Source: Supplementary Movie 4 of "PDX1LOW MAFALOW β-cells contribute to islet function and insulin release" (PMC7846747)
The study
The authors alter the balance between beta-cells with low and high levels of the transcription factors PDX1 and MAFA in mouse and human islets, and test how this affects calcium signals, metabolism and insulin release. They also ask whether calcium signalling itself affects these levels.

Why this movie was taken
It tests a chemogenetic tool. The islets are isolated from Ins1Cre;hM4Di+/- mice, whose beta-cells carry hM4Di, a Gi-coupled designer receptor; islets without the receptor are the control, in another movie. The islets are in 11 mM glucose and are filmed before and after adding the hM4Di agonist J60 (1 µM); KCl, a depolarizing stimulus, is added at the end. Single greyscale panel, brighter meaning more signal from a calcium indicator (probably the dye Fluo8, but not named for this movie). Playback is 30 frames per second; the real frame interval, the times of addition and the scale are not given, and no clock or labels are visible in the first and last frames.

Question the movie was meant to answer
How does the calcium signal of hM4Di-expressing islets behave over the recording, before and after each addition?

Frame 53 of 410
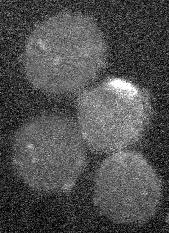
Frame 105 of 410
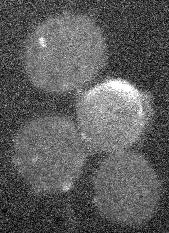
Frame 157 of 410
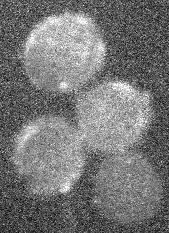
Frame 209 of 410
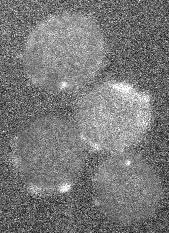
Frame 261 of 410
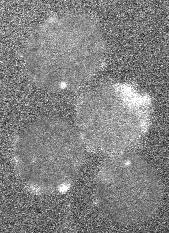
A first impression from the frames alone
A long-lit cell group goes dark, then appears to relight at the same spot about 240 frames later, during the quiet phase. Seen: a small elongated group is faint at 47-71, stands out at 94-129, and is gone by 141. In the close-ups of 374-388 a bright spot reappears at essentially the same position, while the islet as a whole is silent. The notes describe the first episode only. Inference: a group that fades and returns at one site was probably not killed or emptied of dye. It behaves like a living cell with very long calcium plateaus, independent of its coupled neighbours. Such cells could be alpha- or delta-cells, which should lack an Ins1Cre-driven receptor, or beta-cells that escaped recombination or are poorly coupled. This differs from the bright groups that climb and vanish for good.

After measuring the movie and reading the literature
One islet spot lights, goes dark, partly relights
In a silenced mouse islet, one small spot that glowed for about 100 frames and went dark is followed about 230 frames later by a weaker, slowly growing glow at nearly the same place, but the movie cannot show whether it is the same cell or what kind of cell it is.

Not tested, and not testable from this movie: which cell type this is, whether it carries the receptor, and whether it is alive. What can be said is narrower. Of 13 sites in Movie 4 that lit and then went dark, 1 relit, and 12 did not. In the receptor-free control 0 of 5 did, so the movies do not differ and no link to the receptor or to J60 follows.

The one site is real. In the top islet a small elongated group brightens from about frame 34, peaks near 101-112 and fades between 133 and 145. From about frame 330 a second glow grows there, reaching z 8.6 just before KCl saturates the image. There is no splice or duplicate frame.

Whether it is the same cell is unsettled. The centres are 0.6 px apart, and stepwise registration of the tissue around the spot finds little net movement. But direct early-to-late registration fails, a rim landmark moved about 2 px, and only the upper part of the group returns. Many other sites light late, and chance alone gives about 0.55 pairs within 3 px. A neighbour is a serious rival.

The first reader's 'independent of its coupled neighbours' is partly supported. While lit, the spot shared less in islet waves than controls, and clipping is not the cause. Before and after, it shared in them normally, which speaks against a permanently uncoupled alpha- or delta-cell. Receptor-free cells are expected, because Ins1Cre spares most alpha-cells, all delta-cells counted and about 2% of beta-cells, and receptor signal looks uneven in Fig. 7g. Nothing identifies one here.

The inference 'not emptied of dye' is weak. The movie behaves as a Fura2 ratio: late on, islet and background are equally bright but the background is noisier, and Fig. 7h is labelled 340/385. In a ratio, darkness is not dye loss, and late bright spots may include autofluorescence.

The source paper reports whole-islet silencing in the text and panels seen; the only chemogenetic supplementary legend found concerns gene expression. Independent single-cell calcium in islets is known. What is left is one site with two slow rises, the second cut short by KCl: most likely one site (about 50%), of modest interest. A longer recording with separate channels, then hormone, receptor and viability stains, would decide.

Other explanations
1. A neighbouring or underlying cell brightens beside the old site (about 30%). FOR: at least 8 other sites turn on from frame 265, another spot lights about 13 px away, only one lobe returns, and chance pairs within 3 px are common. AGAINST: 0.6 px unregistered match and small local drift.
2. Ratio or autofluorescence effect as dye signal weakens (about 15%). FOR: late in the movie islet and background have equal mean (159) but background noise is higher (34.8 against 21.4), the islet becomes darker than background, Fig. 7h is labelled Fura2 340/385; weak contrast from about 180 suggests a persistent feature. AGAINST: contrast about triples from 330 to 388 while the surroundings change little (157 to 165), and this does not explain the first collapse.
3. Damaged or dying cell (for episode 1, may combine with 1). FOR: slow climb then faster collapse, also at (57,62) and (64,86), and 12 of 13 darkened sites stay dark. AGAINST: a true relight of the same cell would contradict it. No death marker; dye loss cannot be judged from a ratio image.
4. Focus change or splice (under 5%): no duplicates or jumps before KCl and adjacent time windows around the spot correlate at 0.83-0.95.

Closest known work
Nearest opened: PMC3471958, calcium in genetically marked alpha-cells in mouse islets, with cell-to-cell differences in response. Same: independent single-cell calcium. Differs: identified cells, Fluo-4, no DREADD; no two long rises at one site in the passages read. Left as new: one site with two slow rises across Gi-DREADD silencing, cell unidentified.
PMC4320308 (opened): Ins1Cre recombines 97.8% of insulin cells, 3.0% of glucagon cells, 0% of somatostatin cells; so receptor-free cells are expected.
PMC4390334 (opened; keyword search returned no passage, so known from the abstract): single-cell calcium with hormone stains after repeated glucose challenges, no silencing.
PMC7846747 (source, opened): whole-islet silencing in the passages and panels seen.

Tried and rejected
Rejected: splice or duplicate frames; pure noise; display clipping as the cause of low wave gain (up to about 20% of spot pixels clip in some windows, but gain is unchanged without them). Unusable: KCl response, because the image saturates; dye loss, because the movie behaves as a ratio image. The overall coincidence p of 0.005-0.02 is not used as proof, because other counted pairs are single sites crossing the threshold repeatedly; under the stricter dark-then-relit rule only this one remains. Control site (186,194) is not accepted as a relight: its peak wanders and it never went dark by the rule.

